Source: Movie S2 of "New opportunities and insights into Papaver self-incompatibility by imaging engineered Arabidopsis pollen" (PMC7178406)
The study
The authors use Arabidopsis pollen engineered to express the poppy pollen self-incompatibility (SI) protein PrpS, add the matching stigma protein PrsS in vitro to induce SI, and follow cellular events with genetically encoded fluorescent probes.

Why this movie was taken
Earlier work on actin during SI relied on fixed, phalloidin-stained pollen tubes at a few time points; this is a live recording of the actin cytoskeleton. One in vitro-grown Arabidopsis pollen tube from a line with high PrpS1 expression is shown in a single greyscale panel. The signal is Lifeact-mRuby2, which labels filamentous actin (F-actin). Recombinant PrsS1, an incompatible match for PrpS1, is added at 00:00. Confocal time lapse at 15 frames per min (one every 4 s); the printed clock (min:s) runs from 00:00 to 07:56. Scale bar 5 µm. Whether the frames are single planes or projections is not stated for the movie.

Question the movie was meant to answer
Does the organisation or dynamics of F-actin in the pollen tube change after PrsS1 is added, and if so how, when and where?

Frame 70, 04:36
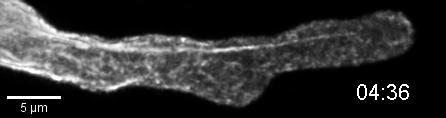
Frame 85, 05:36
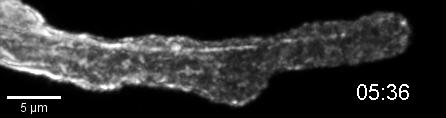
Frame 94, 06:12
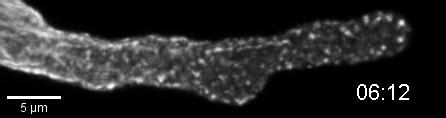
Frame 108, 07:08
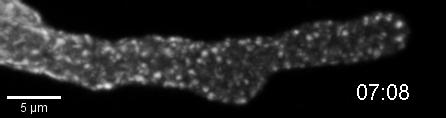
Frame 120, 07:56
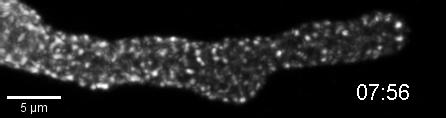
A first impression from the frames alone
Foci conversion starts after a long lag and its front slows as it moves from apex to base. Frames: foci are absent for almost six minutes. They then appear at the dome near 05:48 and fill the neck by about 06:00, roughly 12 µm from the tip. They are distinct in and beside the bulge by about 06:08 and reach the basal shank only at 07:00-07:08, about 20 µm further back. By the scale bar this is roughly 1 µm/s in the apical part and 0.3-0.4 µm/s behind it. Inference: slowing would suit a diffusing or relayed signal (Ca2+, H+), or a uniform signal acting on increasingly thick, crosslinked cables. Published work in similar Arabidopsis tubes reports earlier acidification near the tip, so the direction is less surprising than the sharp onset and the slowing.

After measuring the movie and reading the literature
Actin clumps form tip-first, base last
In one self-rejecting pollen tube, actin clumps took hold within seconds of each other over the 14 µm nearest the tip about six minutes after the signal, and over a minute later at the base, an order that published acidity measurements could explain.

This rests on one tube in one movie; no other actin movie exists to repeat it, and no cause could be tested. The question was whether self-incompatible actin cables turn into stationary clumps (foci) in a wave from tip to base that slows.

Order and basal delay hold. Counting spots that stay put, conversion is at 359-363 s over the first 14 µm, 367 s at 14-20 µm, about 390 s at 20-30 µm, and 424-447 s at 30-37 µm. The base lags by 70-114 s in 6 of 6 settings. The frames show basal cables still curling and breaking while the rest is punctate.

Slowing is less secure. It appears in 5 of 6 density settings. But back-tracking 118 individual foci confirms the order while bending the other way, and coarser bins show a plateau with one late step at the base. I would call it a late base, with slowing possible. The apical 1 µm/s is not measured over the first 14 µm, where no lag is resolved. Nor is the tube foci-free for six minutes: fixed spots sit on the dome by about 05:24-05:40.

Could bright basal cables simply hide foci? Simulated foci switched on everywhere at once appear within 11 s of each other, and spots of final basal brightness are mostly found before real ones appear. Against this, dim basal foci are nearly all missed, so basal times are upper estimates. Focus flicker and brightness steps hit all positions together.

The source paper reports the core: foci formation is sudden, first near the tip, later throughout. Its Fig. 5 shows what looks like this tube with a pH sensor, and the movie's line carries that sensor; by eye the base is least acid at 6 min, when it alone lacks foci. A second rapid tube has the same order. Later work finds a threshold near pH 5.8 and a tip that stays more acid than the shank.

I infer, without testing, that positions convert as local pH passes the threshold (about 55%). Slower breaking of thicker basal cables is the main rival (about 30%), since cable density follows the same axis. Published averages in which tip and shank nearly converge by 4 min count somewhat against pH alone. A relayed signal is not needed.

What remains new is a timetable for one tube: small, and close to what the paper already shows. Figs 4, 5, 6 and Table S1 contain no such timetable.

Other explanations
1. Thicker basal cables take longer to break under a uniform trigger (about 30%; may add to pH). For: basal brightness more than double the apex; basal cables curl and fragment before foci appear; in Fig. 4B basal cables are unconverted at 8 min; foci form from severed fragments. Against: pH was not uniform in Fig. 5A. The movie cannot separate it from pH.
2. Diffusing or relayed Ca2+/H+ signal from the tip (about 8%). For: density-based slowing. Against: no resolvable lag in the first 14 µm; individual foci bend the other way; published acidification is early in both tip and shank. No Ca2+ data for this tube.
3. Detection or display artefact (about 7% for the basal delay; perhaps 35% for the shape of the slowing). For: dim basal foci are missed, focus flicker and brightness steps. Against: simulated simultaneous foci give at most 11 s spread, and intact basal cables are directly visible.
4. Uneven arrival of added PrsS1: cannot be excluded; flow direction unknown.

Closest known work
NEAREST: PMC7178406 (source, opened): reports sudden foci, tip region first, then throughout, with pH in the same tube. Left over: only the arrival times by distance and the basal delay of 70-114 s.
PMC9796540 (2022, same group, opened in part): pH threshold about 5.8 for foci; pH kymographs at 5, 15 and 30 µm; acidification progressing along the axis; foci from severed fragments. No foci arrival against distance in the passages read.
PMC3695568 (opened by keyword): S-specific foci in fixed Arabidopsis pollen with negative controls; no order along the tube in those passages.
PMC13098185 (opened by keyword): oxidation rises relatively uniformly along the tube; not actin.
PMC11530775 (opened by keyword): review; no relevant passage found.
Wilkins 2015 and Poulter 2010 (cited in the source) were not found as open papers and not read.

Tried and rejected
Blob/ridge and percentile kymographs: fits failed or hit bounds at the base. Single-frame counts: dominated by flickering filaments. Correlation to the final pattern: unusable errors in several bands, no clear order. Frame-to-frame stability: distorted by the frame-97 step and static basal cables. Coarse-band fit: straight-line slope 0-26 µm 1.2 s/µm (CI 0.26-2.0) and none at 13-32 µm (0.09, CI -1.5 to 2.0), so intermediate delay is not seen with that binning, while 25-37 µm gave 7.9 s/µm (CI 5-12.7). Individual foci: order yes, slowing contradicted. Figure pixels could not be read by script, so pH is by eye. One script failed on a library argument.

